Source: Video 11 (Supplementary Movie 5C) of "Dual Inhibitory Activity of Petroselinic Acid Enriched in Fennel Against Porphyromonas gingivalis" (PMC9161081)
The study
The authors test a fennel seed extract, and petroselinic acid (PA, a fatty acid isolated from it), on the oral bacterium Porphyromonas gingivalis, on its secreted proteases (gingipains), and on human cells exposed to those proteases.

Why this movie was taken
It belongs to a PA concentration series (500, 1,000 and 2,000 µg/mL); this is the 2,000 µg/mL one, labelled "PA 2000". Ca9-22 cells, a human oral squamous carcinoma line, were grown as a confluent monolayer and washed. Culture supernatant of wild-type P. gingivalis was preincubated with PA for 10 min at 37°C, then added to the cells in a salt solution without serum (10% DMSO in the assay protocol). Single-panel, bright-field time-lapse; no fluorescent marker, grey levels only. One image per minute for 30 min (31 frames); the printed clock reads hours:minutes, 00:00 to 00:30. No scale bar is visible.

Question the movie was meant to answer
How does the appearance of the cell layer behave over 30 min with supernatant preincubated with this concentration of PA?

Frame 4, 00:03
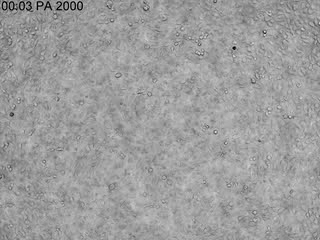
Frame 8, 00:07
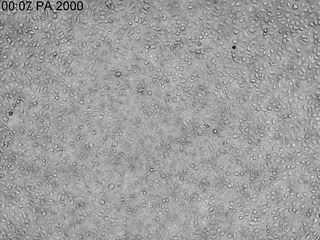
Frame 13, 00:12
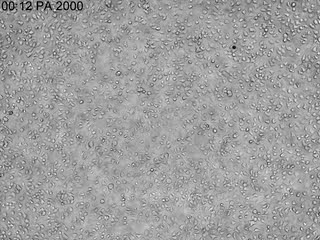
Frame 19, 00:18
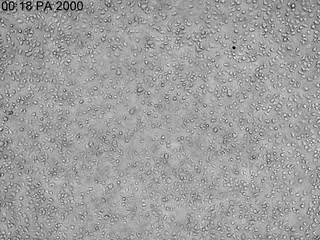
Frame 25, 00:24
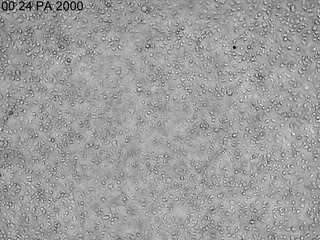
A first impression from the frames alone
Cells round where they stand and stop there: rounding is uncoupled from gathering into clumps. Seen: compact bright-centred outlines emerge mostly between 00:03 and 00:12, then most hold their positions to 00:30 with no peeling or broad gap. According to the earlier notes, both vehicle layers go on to clumps and strands. Inference: break-up may need more cleavage (substrate anchors) than rounding (junctions or some anchors), so partly restrained gingipains could stop the process midway. Alternatively PA or DMSO may leave cells unable to contract or move further. Either reading separates two steps usually seen as one.

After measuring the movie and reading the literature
Treated cells round up but mostly stay put
In three of three films where bacterial protease fluid was first mixed with a fennel fatty acid, human mouth-cancer cells still rounded up but then mostly stayed in place until 30 minutes, whereas in two of two films without it they gathered into clumps and left bare gaps.

What is missing comes first: nothing opened shows PA without the bacterial supernatant, PA with gingipain-null supernatant, or cell viability. The behaviour is seen; its cause is untested.

P. gingivalis proteases make epithelial cells round up and come loose. In 2 of 2 vehicle movies, flat Ca9-22 cells round (half-rise in contrast at 5 min), form an even field of rounded cells, then gather into clumps and strands, leaving bare plastic. The largest spaces begin to widen at 00:12 and 00:14, and only 160/558 and 145/565 tracked patches end within 2 px of where they were at 00:12.

In 3 of 3 PA movies cells also round, but spaces do not widen by the same criterion. Patches ending within 2 px number 571/580 (PA 500), 569/580 (PA 1000) and 497/579 (PA 2000). In PA 2000, 77/579 seem to move over 3 px, but of the 362 matched well throughout, 360 stay within 2 px; the other 217 are not reliably measured in this dim film. HEF 640, an extract containing PA, shows a milder form. Vehicle movies degraded to PA 2000 contrast and noise still show clumping and motion. Drift, duplicates and frozen blocks were excluded.

PA 500 is most informative. It rounds about as fast as vehicle by three measures yet opens no broad gaps in the next 25 min, so slower rounding alone does not explain the difference. It also counts against an absolute statement: a close-up shows small clusters and small gaps. Gathering is strongly reduced, not abolished, and clumping after 30 min cannot be excluded. There is one movie per dose.

Two causes are nearly equal. Partly restrained gingipains may round cells yet leave anchors; about 70% of both activities remains at 16 µg/mL, the highest dose assayed. Or PA, at roughly 2-7 mM without serum, may harm or stiffen the cells, since other unsaturated fatty acids kill tumour tissue above 0.5-1 mM. DMSO, at 10% in the test mixtures, does not readily explain the contrast with vehicle.

The paper reports less detachment with more PA, and Fig 4F shows closed layers at high dose. The supplement pages for Movies 4 and 5 show only first frames. Separation of rounding from gathering is not stated in what I read. The nearest work opened, on purified gingipains (PMC7198712), has rounding with detachment and a dose threshold, but no rounded-and-held state in the passages read. I rate this a real, modest finding: a new case of a known kind. PA-only wells, a viability dye and a gentle wash would decide it.

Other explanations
1. PA itself damages, kills or stiffens cells, so they round but cannot gather (about 40%). For: 500-2,000 µg/mL is about 1.8-7 mM (arithmetic, 282 g/mol) in serum-free salt solution; other unsaturated fatty acids killed over 90% of tumour micro-organs above a 0.5-1 mM threshold even with serum (different acids); movement is cut at 500 µg/mL with no loss of rounding speed. Against: no viability data; many spread-looking cells in Fig 4F at 885-1,770 µg/mL. May combine with the favoured explanation.
2. Delay only, clumps after 30 min (about 10%). For: filming ends at 30 min; small clusters in PA 500. Against: vehicle voids widen 7-9 min after contrast half-rise; none of the 3 PA movies does so in 22-25 min.
3. DMSO alone: does not readily explain the difference from vehicle, as test mixtures contain 10% DMSO and the vehicle is DMSO; the exact vehicle percentage in the movies is not stated. It could add to rounding everywhere.
4. Optical clearing of PA emulsion or focus as the whole story (about 5%). For: PA 2000 is mottled at first. Against: PA 500 and 1000 show flat cells becoming round.
5. PA droplets or film holding cells down: not tested, no direct evidence.

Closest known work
Nearest: PMC7198712 (opened, passages): purified RgpB and HRgpA at 40 nM round and detach viable keratinocytes in 45 min, 4 nM does not; Kgp needs 100 nM to detach similar numbers. Same: gingipain-driven rounding and detachment with a dose threshold. Left as new: rounded cells that hold place for the rest of a 30-min film with PA present.
PMC9161081 (source, opened): same movies; reports less detachment, not rounding that stops short of gathering.
PMC10165398 (opened, passages): partial adhesion loss triggers actomyosin rounding in Accutase-treated HeLa cells and further adhesion loss; no monolayer clumping, no gingipain.
PMC7755767 (opened, passages): gingipain-related Ca9-22 detachment; no such intermediate in passages read.
PMC2801488 (opened, passages): toxicity of other unsaturated fatty acids; petroselinic acid not tested in passages read.

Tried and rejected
Frozen blocks, duplicate frames, drift. Low contrast hiding clumps. Slower rounding as the sole reason (PA 500). My earlier claim that PA 500 is fully arrested: withdrawn, as small clusters form. My earlier '5 min' lag to vehicle gaps: corrected to 7-9 min. Linked-spot tracks (248 of 1,802) replaced by patch tracking because they select still cells. No literature hit for a gingipain rounded-but-held state or PA toxicity on these cells in my searches.

